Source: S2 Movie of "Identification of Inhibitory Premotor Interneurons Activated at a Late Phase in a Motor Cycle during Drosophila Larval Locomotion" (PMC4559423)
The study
The authors look for interneurons of the ventral nerve cord (VNC) that may take part in larval crawling, in which waves of muscle contraction travel along the body segments. They study GVLIs, one pair of interneurons in each abdominal segment A1-A7, using anatomy, calcium imaging and light activation.

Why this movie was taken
To test local activation of these neurons. A third-instar larva (R26F05-Gal4 > UAS-CsChrimson) is dissected to expose the CNS and body wall. In the VNC this driver labels only GVLIs; it also labels a few cells in the brain and subesophageal ganglion. CsChrimson is a light-gated cation channel that depolarizes the cells expressing it. Blue laser light (488 nm) is applied to a small region spanning a few VNC neuromeres. Single greyscale view, 4x objective, CCD camera, dim white light; no fluorescent reporter is described. The "OFF" label presumably means stimulating light off (explained only for S1 Movie). Body orientation, frame interval and scale are not given.

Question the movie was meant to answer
Does illuminating a few neuromeres change muscle contraction in the body wall, and if so, when and where?

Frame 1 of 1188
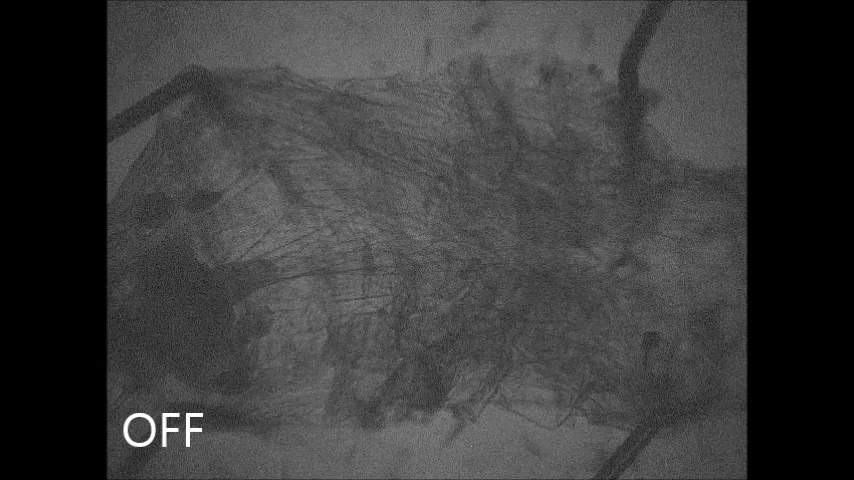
The larva's motor circuit is laid out here with its output still attached. Motor neurons in each VNC neuromere send axons through the segmental nerves to the body-wall muscles, and in intact crawling these segments fire in sequence, so contraction travels along the body. Known work shows that an isolated CNS can still generate such waves, so this fillet, held open by pins, may still produce them without touching the ground.

Fine dark strands fan out from a dense mass near one end of the fillet and spread over the striped muscle sheet. They are probably segmental nerves leaving the CNS, which would put the head toward that mass, though tracheae or other tissue could look similar and orientation is not given.

The experiment will depolarize GVLIs in a few neuromeres through CsChrimson. If they influence motor output, muscles in the matching segments, or in others reached through the circuit, should tense, relax or change their timing. Contrast comes from transmitted light, so GVLI activity itself is invisible and muscle movement is the readout.

The label reads OFF, so the stimulus is presumably absent and this is a baseline posture. A single frame cannot tell whether the muscles are resting or midway through a spontaneous wave.

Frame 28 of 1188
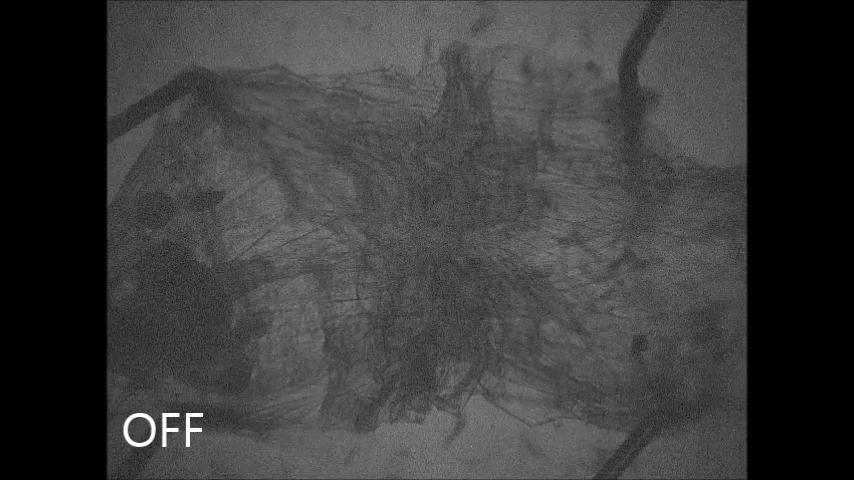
The circuit is driving a spontaneous wave of muscle contraction along the body, with the stimulus still marked OFF. A dense band of shortened muscle, at first farther from the presumed CNS, moves steadily segment by segment toward it and reaches the middle of the fillet. The segments it leaves behind turn paler and stretch out again, so muscles relax as their neighbours ahead take over. The first frame therefore caught a wave already under way, not a resting baseline.

Both sides of the fillet darken together, which suggests that left and right motor neurons of a segment fire nearly in step. Shortened muscle probably looks darker because it thickens and bunches the body wall, letting less light through.

If the dense mass does mark the head end, this is a posterior-to-anterior wave, the pattern of forward crawling. Its progression without laser light suggests that the central circuit is working after dissection, giving the later GVLI activation an ongoing rhythm to act on.

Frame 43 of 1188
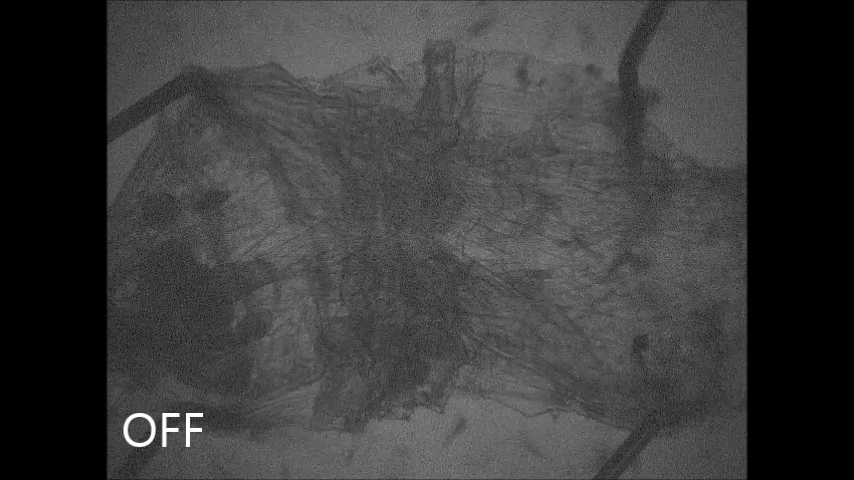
The spontaneous wave keeps travelling toward the presumed head end, handing contraction on to the next segments while those behind let go. The dense band of shortened muscle advances by roughly another segment's width, and the muscle on its trailing side lengthens and pales, most clearly near the midline. The free edge of the body wall is drawn along with the band, so the muscles are pulling on the fillet as well as changing its density. Segments nearest the dense mass still look mostly extended, so the wave has not yet reached them fully.

Relaxation following so closely behind contraction suggests that each segment's motor neurons fire a limited burst. In other larval work, inhibitory premotor interneurons shorten such bursts, and excitation passes to the neuromere ahead; both are probably at work here, though neither is visible. Elastic recoil of the pinned body wall could also help re-extend the relaxed muscles.

With the label still OFF, this progression serves as the unstimulated comparison for GVLI activation.

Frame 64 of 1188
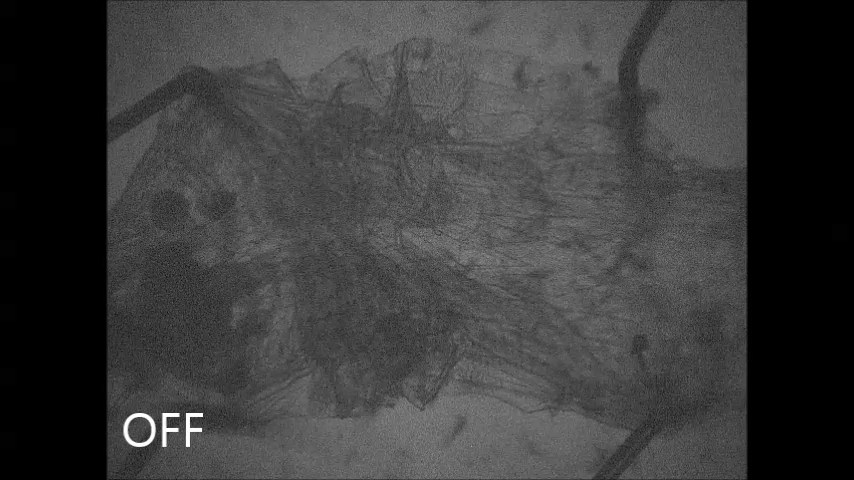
The spontaneous wave enters the segments nearer the presumed head, so the circuit is still passing activity from neuromere to neuromere with the label OFF. Muscle there, still extended and pale in the previous frame, gradually shortens and darkens. Behind it the formerly dense midbody muscle re-extends, first near the midline and along one flank. New folds rise at that flank's free edge as contraction bunches the cuticle ahead.

The opposite flank follows less completely: its dense zone advances, but its trailing part stays dark. This weakens my earlier suggestion that both sides fire nearly in step. Either left and right motor output differ slightly in timing, or uneven pinning and stretch slow that side's re-extension; muscle movement alone cannot separate these.

Ordered release behind the front still fits a brief motor burst in each segment, probably ended by premotor inhibition. Whether GVLIs contribute to that ending is what stimulation can test.

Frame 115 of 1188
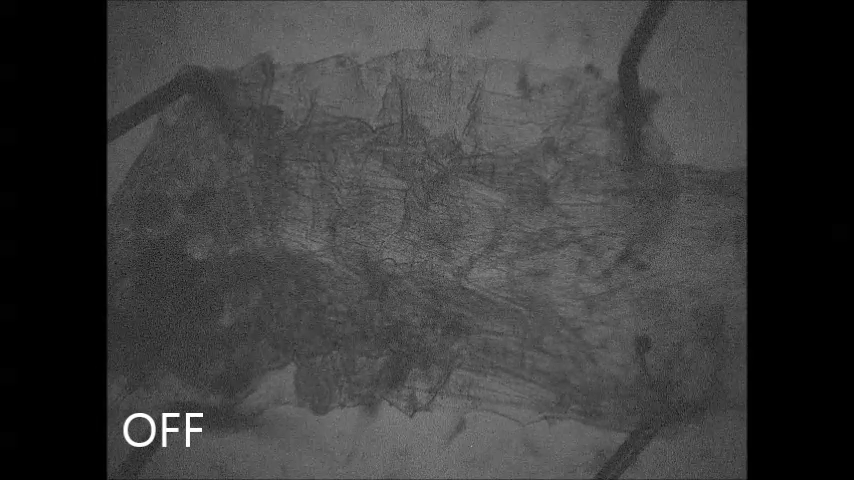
The spontaneous wave reaches the segments beside the presumed CNS, still with the label OFF, while the muscles it has passed recover. On one flank the contracted band moves about one segment farther, and tissue around two round bodies near that end darkens as the body wall bunches. Midbody muscle behind it pales and lengthens until segment borders reappear.

The opposite flank now releases too: its trailing muscle begins to pale, and its edge is pulled inward near the dense mass. Its earlier darkness was therefore at least partly delayed relaxation, though later motor output and slower passive recoil remain equally possible.

The front seems to advance more slowly than before. Perhaps muscles near the pinned end shorten against a stiffer load, or the circuit passes activity on more slowly as the wave finishes. Forward-type propagation remains provisional, because neither the dense mass nor the round bodies identify the head securely.

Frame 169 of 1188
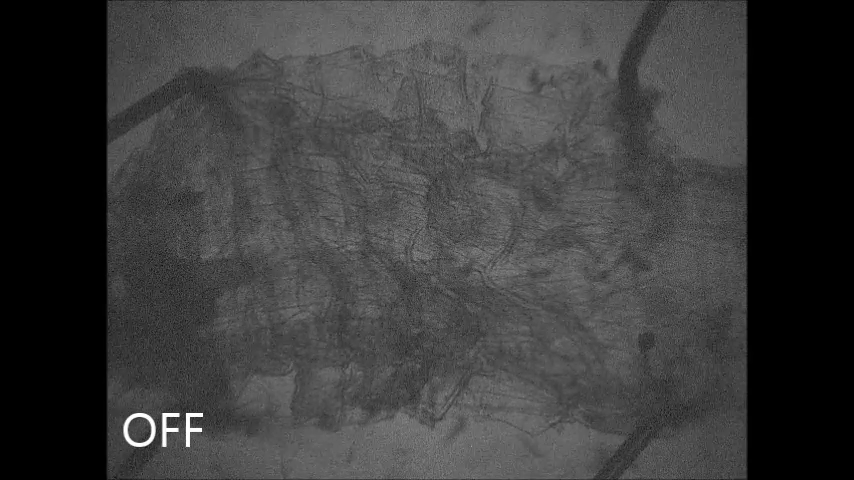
The spontaneous wave finishes at the presumed head end and the body wall behind it lets go, still with the label OFF. At first the most anterior muscle keeps shortening: striped tissue that was still pale darkens, its free edge puckers, and tissue near the round bodies is drawn headward until roughly frame 131. Then, mostly between about frames 137 and 155, the broad dark zone on the slower flank breaks up into pale, lengthened muscle with clear transverse segment borders.

The rear had already paled, and the segments nearest the presumed CNS recover last, so release follows the front headward. That order fits motor bursts ending in sequence along the VNC. As the anterior muscles release, the midbody on both flanks slides tailward by roughly a quarter to a third of a segment, so recoil of the stretched cuticle and muscle is probably drawing the slack tissue back out.

A dark patch remains in the midbody of the slower flank. It could be lingering motor output or tissue not yet pulled flat. Without stimulation, this stepwise recovery is baseline behaviour that should not later be credited to GVLIs.

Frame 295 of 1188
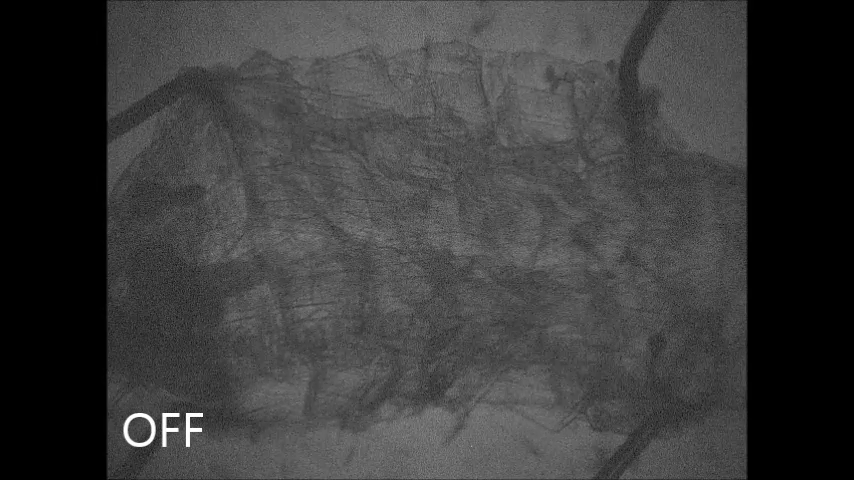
The circuit pauses and then starts a new contraction at the presumed tail, still with the label OFF. For most of the interval the muscles hardly change, so motor output is probably low or steady after the spontaneous wave. From about frame 281, within some 14 frames, both flanks and the midbody are drawn toward the end away from the dense mass. Tissue there darkens, while midbody folds and winding strands smooth out or blur and the segments between them and the presumed CNS lengthen.

This pattern suggests that rear muscles contract and pull the slack body wall tailward. Some blurring may mean the sheet lifted out of focus. In forward crawling the tail contracts first, so this could be the start of another wave like the first one, but no travelling front is visible yet.

The dark midbody zone on the slower flank persisted through the pause, then opened when pulled. It was therefore probably partly slack, folded tissue, so darkness alone does not prove active contraction.

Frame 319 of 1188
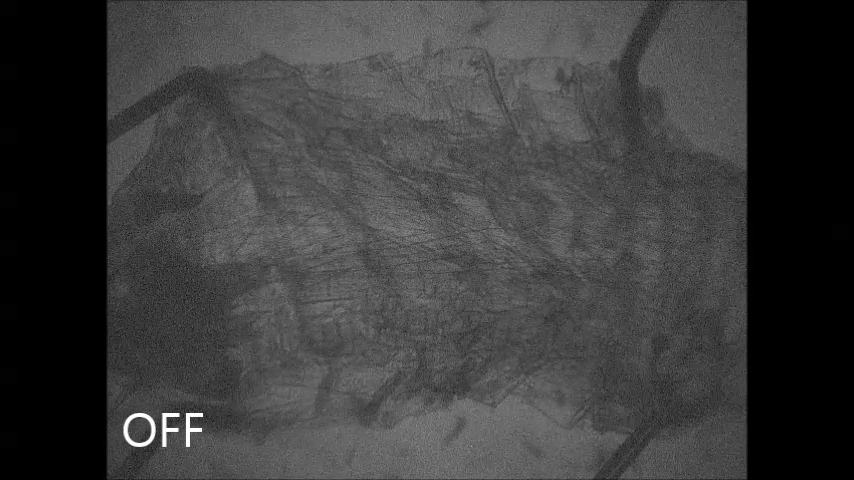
Muscles at the presumed tail keep shortening and then slow, loading the rest of the body wall, with the label still OFF. Midbody tissue slides tailward by roughly a fifth to a half of a segment, folds along both flanks move with it, and the winding strands straighten into taut oblique lines that run from the pinned head end toward the contracted tail. Most of the pull comes early; afterward the tissue creeps less, as if muscle force now approaches balance with the pins and stretched cuticle. The obliqueness probably reflects a fixed anterior anchor, so it need not mean stronger motor output on one side.

The strands sharpen as they tighten, so real tension, not only defocus, smoothed the folds seen in the previous note. At the tail, the flank beside the dense mass has darkened strongly, while the opposite flank still shows a pale, folded flap. No front has yet moved headward. Sustained firing of posterior motor neurons, as in the opening phase of a forward cycle, fits this best, although a tail contraction that never propagates would look the same so far.

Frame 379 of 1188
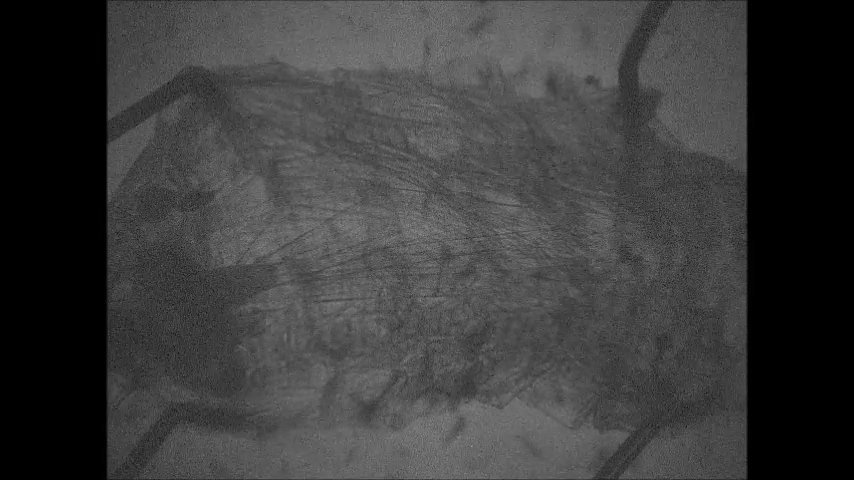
The tail contraction continues and now draws in the flank that had lagged, so the slowing at frame 319 was not its end. That flank's free edge, previously a pale flap with sharp folds, is pulled tailward and toward the midline and darkens, mostly early in the interval and then by slow creep. The opposite flank, already dark at the tail, shifts less. Motor output to the lagging side may come later, though uneven pinning could produce the same asymmetry.

As tissue shifts, many strands straighten into a fan converging on a dark tapered process of the dense mass. Segmental nerves leaving the VNC would look like this, held taut between the CNS and the contracting rear. If so, the process tapers toward the contracted end, which supports reading that end as the tail. It is a better guide to orientation than the round bodies.

The OFF label disappears only at the end, so this movement began before any likely stimulus and cannot be credited to GVLIs. Light may now be on, but no illuminated spot is evident.

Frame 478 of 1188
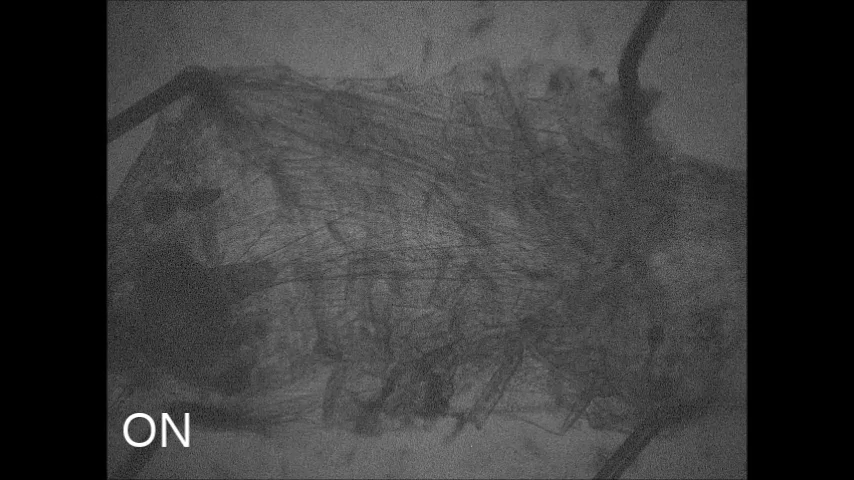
The circuit begins to pass the tail contraction toward the midbody, now with the stimulus marked ON. Around the label change, within some 20 frames, the midbody shifts sideways toward the flank beside the presumed VNC, and on that flank its tailward creep reverses into a slight headward movement. A small glint, probably the laser, appears at the base of the VNC process from frame 383 and recurs about every 33 frames, so the exact onset of light is not resolved. The shift began on the opposite flank some frames before the first glint, and this contraction had already moved in steps, so it cannot be assigned to GVLIs.

The dense zone then spreads slowly from the tail toward the midbody, mostly late in the interval, while muscle behind it pales. Segments beside the presumed VNC stay extended, with visible borders. This is the tail-to-head direction of a forward-type wave, if the fan does leave the VNC's posterior tip.

CsChrimson should now be depolarizing GVLIs in the lit neuromeres, yet the body wall neither relaxes nor contracts as a whole. What the front does on reaching the still-extended segments will be more informative.

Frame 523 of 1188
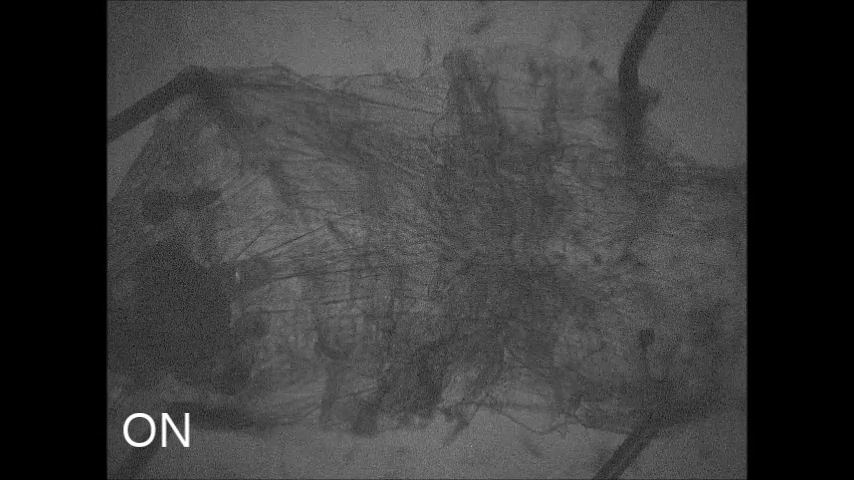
The circuit is now propagating an organized wave under the ON label: contraction moves from the presumed tail into the midbody, and muscle behind it relaxes. The dense band shifts by more than a segment's width toward the nerve fan, with most of the advance around frames 500-511 and little in the last ten frames. Both flanks take part. Behind it, the body wall pales and lengthens, so motor bursts there have probably ended. This supports the forward-type reading, if the tapered process is the VNC.

The small glint at the base of that process keeps recurring. It is probably the laser, seen only when its scan coincides with the camera exposure, which strengthens the VNC identification and suggests that more anterior neuromeres are being lit.

GVLI activation has therefore not blocked propagation through the posterior and into the middle segments. Those segments may simply be driven by unlit neuromeres. The segments nearest the VNC still look extended, and the test is whether the wave enters them.

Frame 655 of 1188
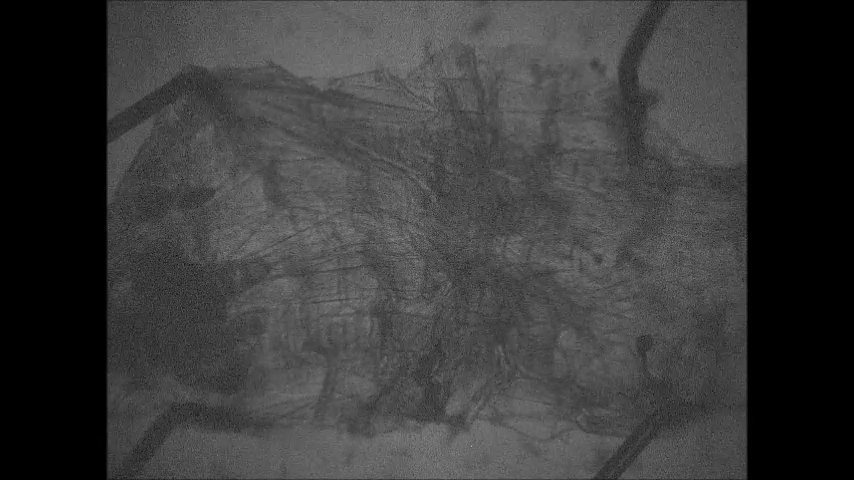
The wave arrests in the midbody while the label stays ON. The dense contracted band holds the same position on both flanks from shortly before the start of the interval to its end, whereas it had crossed a segment within about ten frames just before. The segments ahead, nearest the presumed VNC, stay extended and are not recruited.

The tissue is not completely still. From about frame 640, before the label disappears and while the glint still recurs, the sheet ahead of the band creeps headward faster, the flank strands tighten and the rear of the band lengthens and pales slightly. This is a small drift, a fraction of a segment, and not a resumed wave.

Depolarized GVLIs therefore probably kept motor neurons of the lit neuromeres from being recruited. Elsewhere GVLIs are described as contacting motor neurons directly but mainly other premotor interneurons (PMC8134441), so the block could be direct or relayed. Whether the held band is sustained by firing is unclear, because slack tissue also stayed dark during the pause after the first wave. Spontaneous failure of this wave is another possibility. The label is now gone, but a faint glint may persist, so the exact end of illumination is uncertain.

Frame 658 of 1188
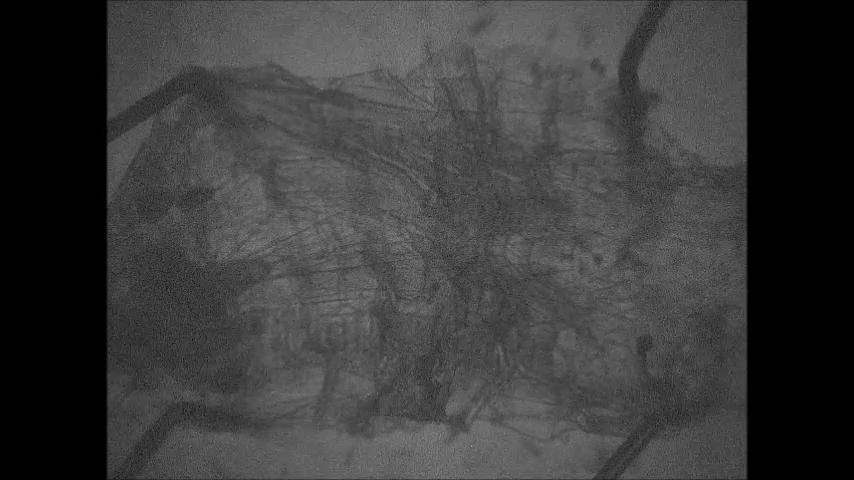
The muscles barely move over these three frames, so the system is essentially where the last note left it: the contracted band lies across the midbody, and most segments beside the presumed VNC are still extended. The sheet ahead of the band continues its slow headward creep on the flank beside the VNC, too little to show a new segment being recruited.

The more useful change is at the base of the VNC process, where the faint glint seen in the previous frame is gone. The laser has probably just been switched off, which would end the CsChrimson current in the lit GVLIs. Because the glint shows only briefly in each cycle of about 33 frames, a few frames without it cannot prove this.

If GVLIs alone were holding back the anterior segments, and the band is still being driven, the wave should now enter them soon.

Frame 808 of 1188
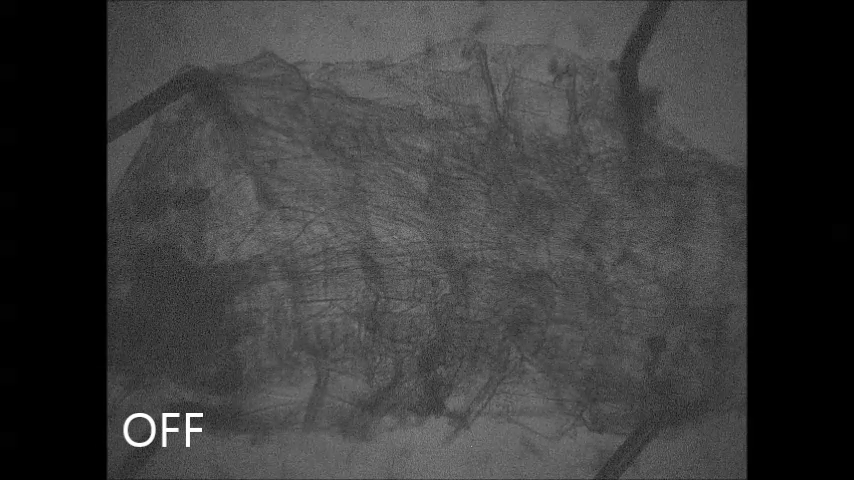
The arrested wave does not resume when the light ends; the circuit starts a new one at the presumed tail instead. The label is back to OFF and the glint no longer returns on its cycle, so stimulation is over. Yet the midbody band keeps its position for more than 100 frames, until about frame 775, paling only slowly. Ahead of it, tissue creeps headward, and muscle on the flank beside the VNC shortens modestly while the other flank buckles higher near its pin, but no dense band enters.

From about frame 775 the rear body wall darkens, the midbody is pulled tailward, strands swing with it, and most of the remaining band opens out. Posterior motor neurons are therefore probably beginning another cycle, and their pull stretches out muscle that may already have been relaxed. The dark band could have been slack tissue for some time, as after the first wave, or muscle kept active by persistent firing.

Either way, prompt anterior entry failed. GVLI activation may have ended that wave rather than pausing it, but spontaneous failure would look similar. A new wave crossing the midbody unlit would be the fairer comparison.

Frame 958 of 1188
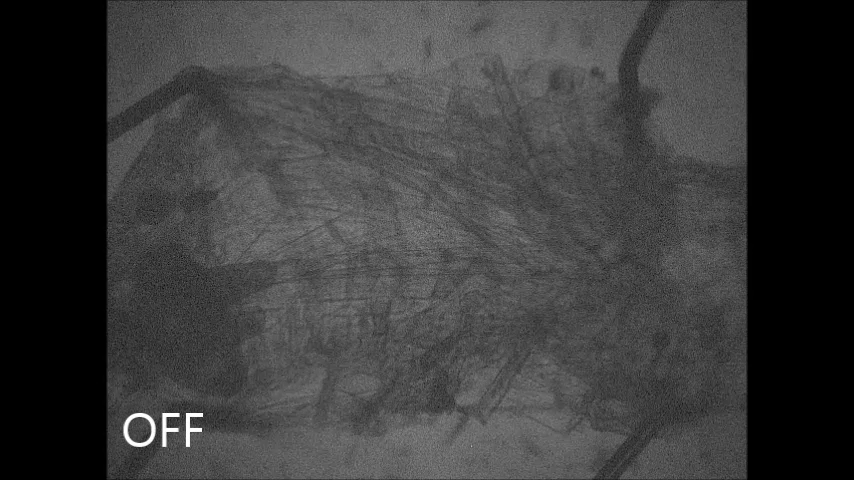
The posterior motor circuit has clearly started a new cycle, which confirms the tail contraction suspected in the last note, still with the label OFF. Muscle at the presumed tail shortens early, most strongly on the flank beside the VNC, pulling the midbody strands into oblique lines. The movement slows in mid-interval. Later, around frames 910-925, the other flank's pale flap is drawn inward and darkens. A paler patch opens at the extreme rear behind the dense zone, so the rearmost muscle may already be relaxing as contraction moves forward. The midbody is pale and stretched, and the segments beside the VNC stay extended.

This closely repeats the tail contraction before the light, including its stepwise pull and the same lagging flank. Rhythm generation therefore survived GVLI activation. The repeated asymmetry points to a stable feature, either pinning or a lasting left-right difference in motor output.

The contraction has not yet crossed the midbody. Whether it passes the earlier stall point unlit remains the key comparison.

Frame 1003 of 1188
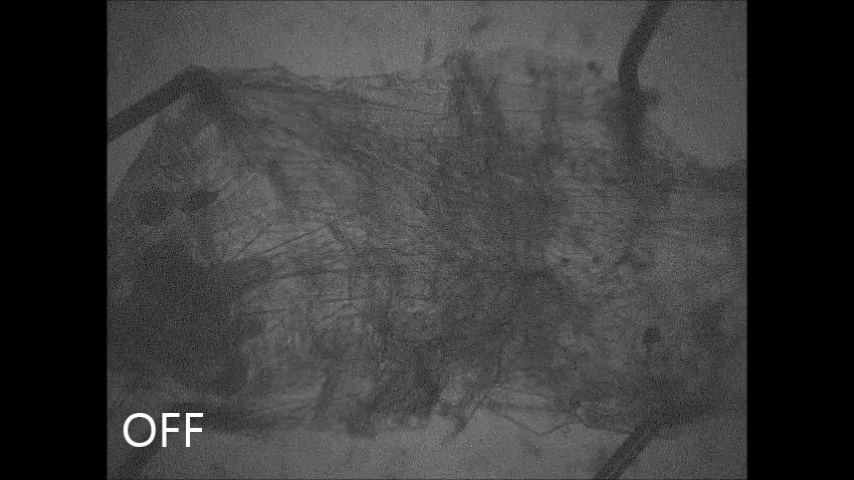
The posterior circuit now carries its contraction forward into the midbody without stimulating light. The dense band of shortened muscle creeps away from the presumed tail at first, then advances quickly in the later part of the interval by about a segment's width or more. Muscle behind it pales and re-extends, first near the midline and then toward the flanks, so the relaxation suspected at the rear in the last note was real. One flank's folds are carried headward and bunch up, and the oblique midbody strands lose their tautness as the band gathers the tissue they cross.

Excitation is probably being handed to more anterior motor neurons while posterior bursts end, with elastic recoil helping the rear lengthen. This forward-type pattern resembles the wave under light up to the midbody, so a similar advance there needed no GVLI effect to explain it.

The segments beside the VNC remain extended, with visible borders. The band has just reached the place where the earlier wave stalled, so the decisive comparison comes next.

